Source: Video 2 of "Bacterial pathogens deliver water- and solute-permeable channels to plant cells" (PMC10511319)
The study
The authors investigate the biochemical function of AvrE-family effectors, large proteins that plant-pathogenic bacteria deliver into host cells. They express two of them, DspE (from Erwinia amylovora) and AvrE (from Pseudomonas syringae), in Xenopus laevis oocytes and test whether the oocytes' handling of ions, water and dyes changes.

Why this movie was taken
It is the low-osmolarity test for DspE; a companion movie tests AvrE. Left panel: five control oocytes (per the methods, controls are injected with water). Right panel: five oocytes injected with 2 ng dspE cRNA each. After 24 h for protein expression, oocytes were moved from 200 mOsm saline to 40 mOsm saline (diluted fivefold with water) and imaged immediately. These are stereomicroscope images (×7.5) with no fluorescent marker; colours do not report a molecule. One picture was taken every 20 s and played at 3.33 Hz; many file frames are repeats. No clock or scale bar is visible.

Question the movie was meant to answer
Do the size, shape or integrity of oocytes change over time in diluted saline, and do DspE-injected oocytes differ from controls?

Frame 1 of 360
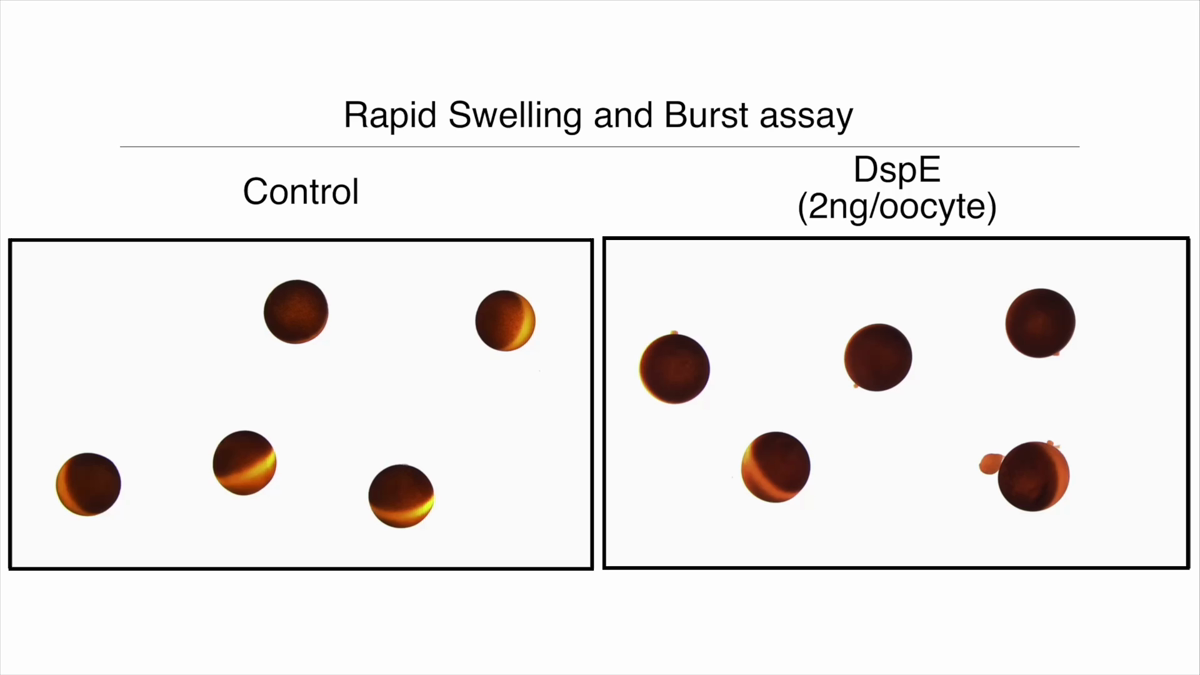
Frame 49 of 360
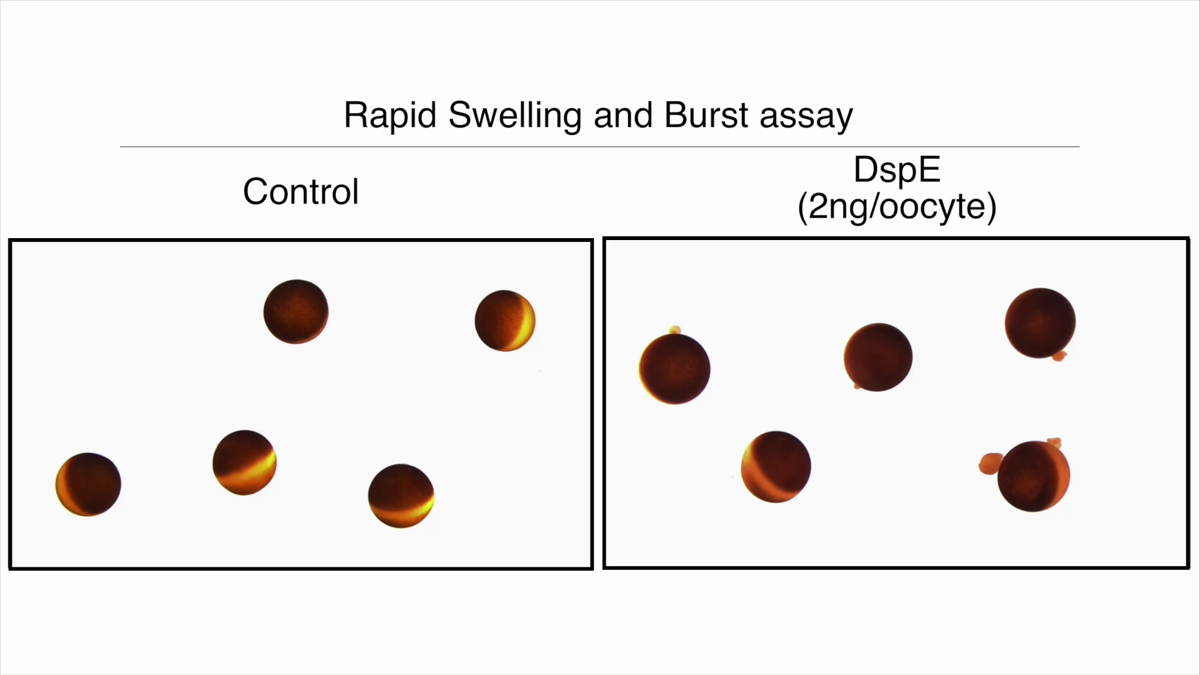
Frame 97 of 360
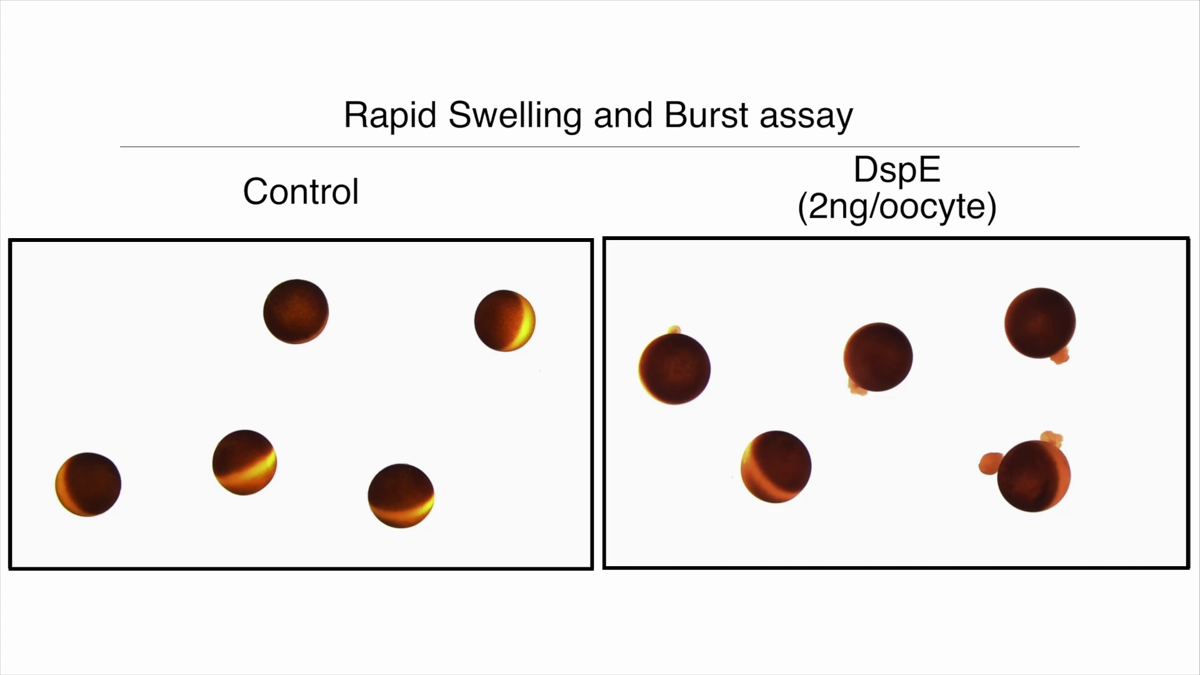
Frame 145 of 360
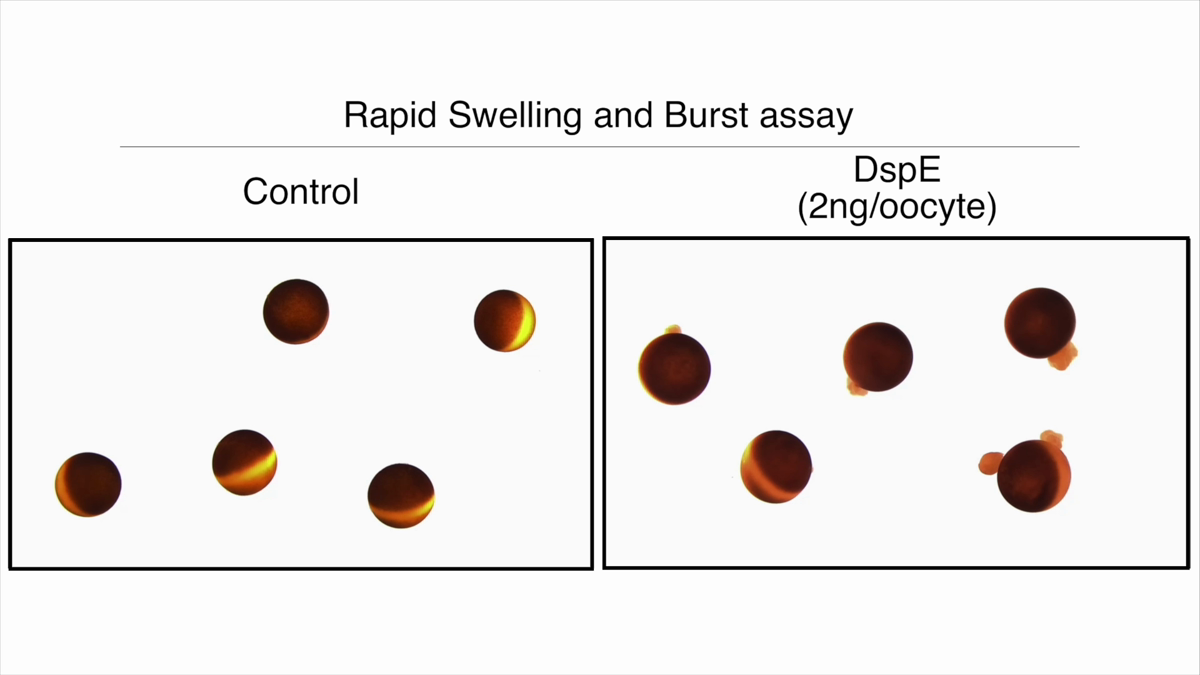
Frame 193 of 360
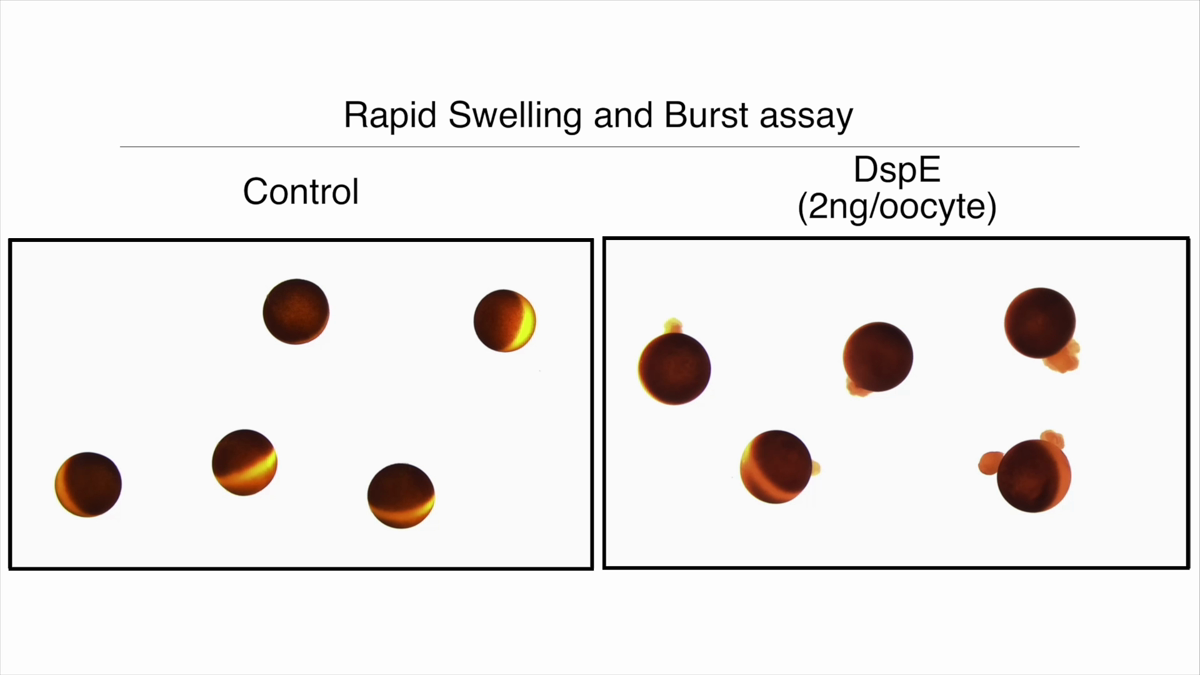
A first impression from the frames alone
A DspE oocyte breaches after less recorded stretch than the controls survive. Seen: the fifth DspE cell is smooth until about frame 141, shows a tip at frames 145-151 and a clear bud by frame 161. By the earlier measurements it had widened only about 3% by then and was swelling about as fast as controls, which end about 5% wider and intact. Inference: its current swelling rate alone does not explain failure. Either DspE weakened the membrane, cortex or envelope, or the cell had already used up stretch before the first picture, consistent with its larger starting size. These are different actions of DspE, and a simple swell-and-burst reading merges them.

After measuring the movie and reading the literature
Pre-swollen egg cell leaks after little further stretch
One frog egg cell making the bacterial protein DspE sprang a leak after widening only about 3% on film, while five control cells widened 4.6-6% without leaking, but it was already about 10% wider than controls in the first picture, and the paper itself reports such earlier swelling.

What cannot be tested comes first: no oocyte was filmed before dilution, stiffness was not measured, and the claim as worded rests on 1 of 5 DspE cells, because the other four carry buds or debris from the start.

In that one cell the observation is right. Its outline is unchanged within noise to frame 137, departs at frame 145, about six minutes in, and the bud then grows. It had widened 3.1%. All five controls pass that value and end 4.6-6% wider, without a bud.

Two parts of the description need correcting. The cell was widening 1.4 to 1.75 times as fast as controls before the bud, matching them only afterwards. And the 3% starts from a cell already 70.2 px across, against a control mean of 64.0; no control exceeds 67.9 px at any time. If it began at control size, an inference, total widening at the leak was about 13%.

The paper supplies the history. At this dose and time DspE oocytes gain about 170 nl in ordinary saline, water-injected ones about 15 nl, with random allocation. The legend says burst is mainly at the injection site. In both movies the starting size differs from controls (exact permutation p = 0.008 each), and 10 of 10 effector cells start larger than any control of their movie becomes, one by a margin within error.

Prior stretch followed by local failure is therefore the best account, about 75% likely. A second event fits it: the first DspE cell bursts anew after 3.6% recorded widening, 14% above control mean, then falls back to its starting size.

Several results count against a simple version. That second burst is away from the first bud, so the injection wound cannot easily explain both. First leaks span about 7-20% above control size, so there is no single threshold. In the AvrE movie the ordering is mixed: about three of five cells bleb below the controls' largest final widening and two above. Because control and effector sizes do not overlap, added weakening by DspE is neither shown nor excluded. An earlier leak on the underside is also possible; the visible face shows no jump.

The reader's second alternative, stretch used up beforehand, is the better supported. The paper plots that swelling separately, so it does not wholly merge the two; it does not give widening at first leak. The practical lesson is modest: change from the first diluted picture is not total strain. Interest is low.

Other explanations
(a) DspE also weakens membrane, cortex or envelope. For: 5 of 5 DspE cells leak, 0 of 5 controls; four leak at or before the first picture; one bursts at a second site. Against: nothing requires it, as sizes do not overlap. Not excluded; about 15% as a needed cause.
(b) Wounds heal worse in swollen, depolarised cells (resting potential -0.18 mV at 2 ng, -22 mV in controls). Not separable here; about 20% as a contributor, overlapping the main account.
(c) Faster current swelling: real, 1.4-1.75x controls, but not sufficient by recorded strain alone, since 5 of 5 controls pass 3.1% intact.
(d) An earlier hidden leak, making 3% an upper limit. For: AvrE cells bleb on the face before the outline changes, and this cell slowed before its bud. Against: no jump on its visible face (change rises smoothly from 6.7 to 9.6 by picture 14, controls 2.7-33; AvrE cells with obvious blebs reach 56). That test misses small blebs and cannot see the underside. About 15%.
(e) Unequal display scale or chance starting size. Control size differs between movies (64.0 vs 78.5 px), so scale is not fixed across movies; edge sharpness is similar within each, a weak test. About 8%.
(f) Compression or repeated-frame artefact: rejected; the bud grows over more than 25 distinct pictures.

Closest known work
Nearest: PMC10511319 (source, opened). Same cells; reports pre-dilution swelling and weak-site bursting, which account for most of the finding. Left over: per-cell widening at leak, and a second burst at a separate site in one cell. PMC10402153 (preprint of it, opened): same text and legends. PMC5936062 (bullfrog oocytes for aquaporins, passages opened): the vitelline membrane adds resistance and collagenase can lower robustness; no burst strain. PMC7339978 (AQP7 swelling assay, passages opened): no burst threshold found. Searches on burst strain, membrane reserve and envelope strength gave nothing closer. Classic aquaporin burst papers are recalled only, not opened.

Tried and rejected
My first draft said two clean AvrE cells bud above the controls' final widening, contradicting the ordering; withdrawn, because one of them shows a face speck by about frame 54, near 2%. A pre-bud bulge on the fifth cell: within control noise. Automatic bud times for AvrE cells 3 and 4: the fit fails at burst and face blebs come earlier. AvrE control 'onset' at picture 38: a 0.7-0.8 px fit shift early on, no bud seen. Circle fit of DspE cell 4 in a check: too few edge points, a check used. Face-change test: rises to 44 in a control with a bright band, so it is weak for small blebs. Absolute nanolitres: no scale bar.

